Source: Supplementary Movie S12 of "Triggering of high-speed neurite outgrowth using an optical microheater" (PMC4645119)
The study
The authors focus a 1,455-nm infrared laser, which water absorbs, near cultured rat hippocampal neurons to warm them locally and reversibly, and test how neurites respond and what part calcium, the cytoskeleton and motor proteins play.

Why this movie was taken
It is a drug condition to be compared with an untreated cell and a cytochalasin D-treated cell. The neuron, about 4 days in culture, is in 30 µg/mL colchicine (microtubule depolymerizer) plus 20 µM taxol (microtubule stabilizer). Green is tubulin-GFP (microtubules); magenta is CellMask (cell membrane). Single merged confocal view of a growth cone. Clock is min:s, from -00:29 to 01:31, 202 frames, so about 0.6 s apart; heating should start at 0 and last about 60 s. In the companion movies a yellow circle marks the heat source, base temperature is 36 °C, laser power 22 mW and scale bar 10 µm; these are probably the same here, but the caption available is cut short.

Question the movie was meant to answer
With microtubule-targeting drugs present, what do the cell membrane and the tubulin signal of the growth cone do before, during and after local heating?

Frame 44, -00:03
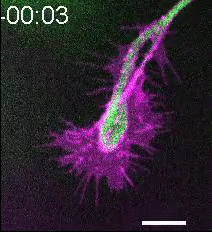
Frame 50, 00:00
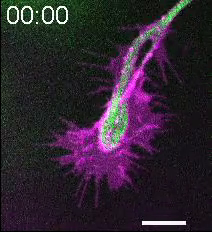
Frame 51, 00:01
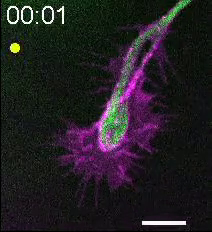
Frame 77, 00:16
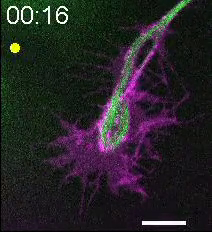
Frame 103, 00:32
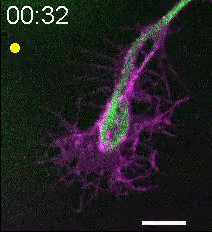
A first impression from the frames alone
Veil gaps open first on the cooler flank and last on the flank facing the heat. Seen: gaps appear between arm and distal lobe by about 00:08-00:15, around the distal lobe by about 00:19-00:22, and through the side lobe nearest the marker only by about 00:25-00:29. Known: temperature falls with distance from the focus and settles within milliseconds, so a simple local temperature threshold predicts the opposite order. Inference: the order may follow each lobe's prior state (the far lobe was already notched and ribbed before heating), local tension, or a signal spreading through the cone.

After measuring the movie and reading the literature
Heated growth cone's veil opens flank before side
In one drug-treated, heated growth cone (1 of 1) the thin membrane sheet on the far flank opened into holes before the lobe nearest the heat, but distance from the heat does not explain it and the only comparable untreated cell did not show the same order.

This rests on one cone and one laser position, and the one comparable untreated cell, S10, does not show the order. No movie offered moves the heat source or shows this drug condition unheated, so cause is untested.

A growth cone is a thin membrane sheet, or veil, between stiff ribs. Here, with microtubules held by drugs, a minute of heating turned much of the veil into a network of ribs and holes. The first reader saw holes appear first on the cooler flank and last on the lobe facing the heat.

Flank before side lobe is real. Lasting closed holes appear in the flank first at 7 of 8 thresholds, with one tie; 24 of 46 flank tiles opened against 5 of 40 in the side lobe, and by 20 s 11 against 0. Dimming when the laser is on was corrected, and flank holes stay dark after it goes off.

The heat reading does not follow. The distal lobe is as far from the laser as the flank (34.6 and 33.5 um; side lobe 27), yet opened in only 4 of 26 tiles and ties with or trails the side lobe at three thresholds. Tiles of flank and side at the same distance, 28-33 um, still differ, 16 of 25 against 2 of 13. Over all 136 tiles opening time does not track distance. From Fig. 1c the temperature difference across the cone is probably under 1 C (inferred). The earliest gap, beside the distal lobe, was there before heating, and so were open notches in the side lobe.

So the flank is special for a reason other than distance. It is not depth from the edge, nor the brightness or rib contrast measured before heating. While opening, it moved outward: 15-24% of its old area emptied, 28-35% was gained outside, and total signal rose to about 1.2 times. This suggests veil being drawn into moving ribs rather than destroyed. But the distal lobe spread even more and did not open earlier, so spreading alone does not predict order in these three lobes.

The network of merging, bent filopodia around a still centre resembles published fold collapse, which takes minutes and needs no heat. The source paper shows this cell as stills and plots whole-cone area only. What is left as new is a small point: uneven, flank-first opening in one heated cone.

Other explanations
1. Warmth keeps the near veil intact (about 12%). For: side lobe opened least and late. Against: far distal lobe opened nearly as rarely; matched-distance tiles still differ; no rank relation with distance; S10 upper lobe opened more in its near third (0.10-0.19 against 0.03-0.06).
2. State before heating (about 30% as a contributor). For: pre-existing cleft. Against: the side lobe was also notched and shrinking, 87 to 70 um2 (threshold 0.35), yet formed closed holes late; measured brightness, rib contrast and edge depth do not separate flank from side.
3. Spreading signal or local tension (about 8%). Neither was measured; calcium was not imaged. No connected front was identified, but no front-tracking test was run.
4. Threshold, dimming or focus (about 7% for flank before side; about 60% for the rank of the distal lobe). Against for the flank: 7 of 8 thresholds, and signal stays near zero after the laser is off. For: distal rank changes with threshold.
5. Fold collapse of filopodia as the mechanism of the network (about 30%, compatible with the best reading). For: merging and bent filopodia, unmoved tubulin bulb. Against: no actin or myosin label; printed case takes minutes.

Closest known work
PMC3705140 (opened, passages read): nearest. Growth cone collapse in NG108-15 cells. Same: lamellipodium degrades, filopodia fold and merge around a centre that stays put, modest area loss (19.5%). Differs: spontaneous, minutes, no heat or microtubule drugs, no near/far comparison in the passages read. Left as new: only a flank-before-side order in 1 heated cone, under a minute.
PMC4645119 (opened): source paper; same cell, order not described.
PMC8921355 (opened, passages read): heating review; blebs and neurites extend toward a 1455-nm source, growth cones repelled by 785-nm light through TRPV1 (Black et al. 2016, not opened). No veil gaps in the passages read.
PMC4713067 (not opened, abstract): Rac1 and Arp2/3 inhibition change growth cone lamellipodia; no heat.

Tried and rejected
Rejected: my earlier explanation by depth from the free edge, because the flank-side difference survives within 2.5 um of the edge. Rejected: my earlier comparison of hand-picked sites at 29.7-31.9 um, which suggested equal timing; all tiles at 28-33 um show the opposite. Rejected: the footprint loss of 58% flank and 16% side as pure tearing, since a check shows the flank also moved outward; a check's own figures are 47% and 21% with different lobe limits and threshold. Single-block holes (distal at 6 s) were dropped. First tile script crashed. S11's correlation (rho -0.30 to -0.42) agrees in sign with far-first but its far third 'opens' at 2 s in faint veil, so it is not counted either way. S10 lower cone: no relation (rho -0.04 to 0.05); S10 upper lobe: rho 0.11-0.12, near tiles opening more. Eight searches gave no paper on order of veil loss in a heat gradient.

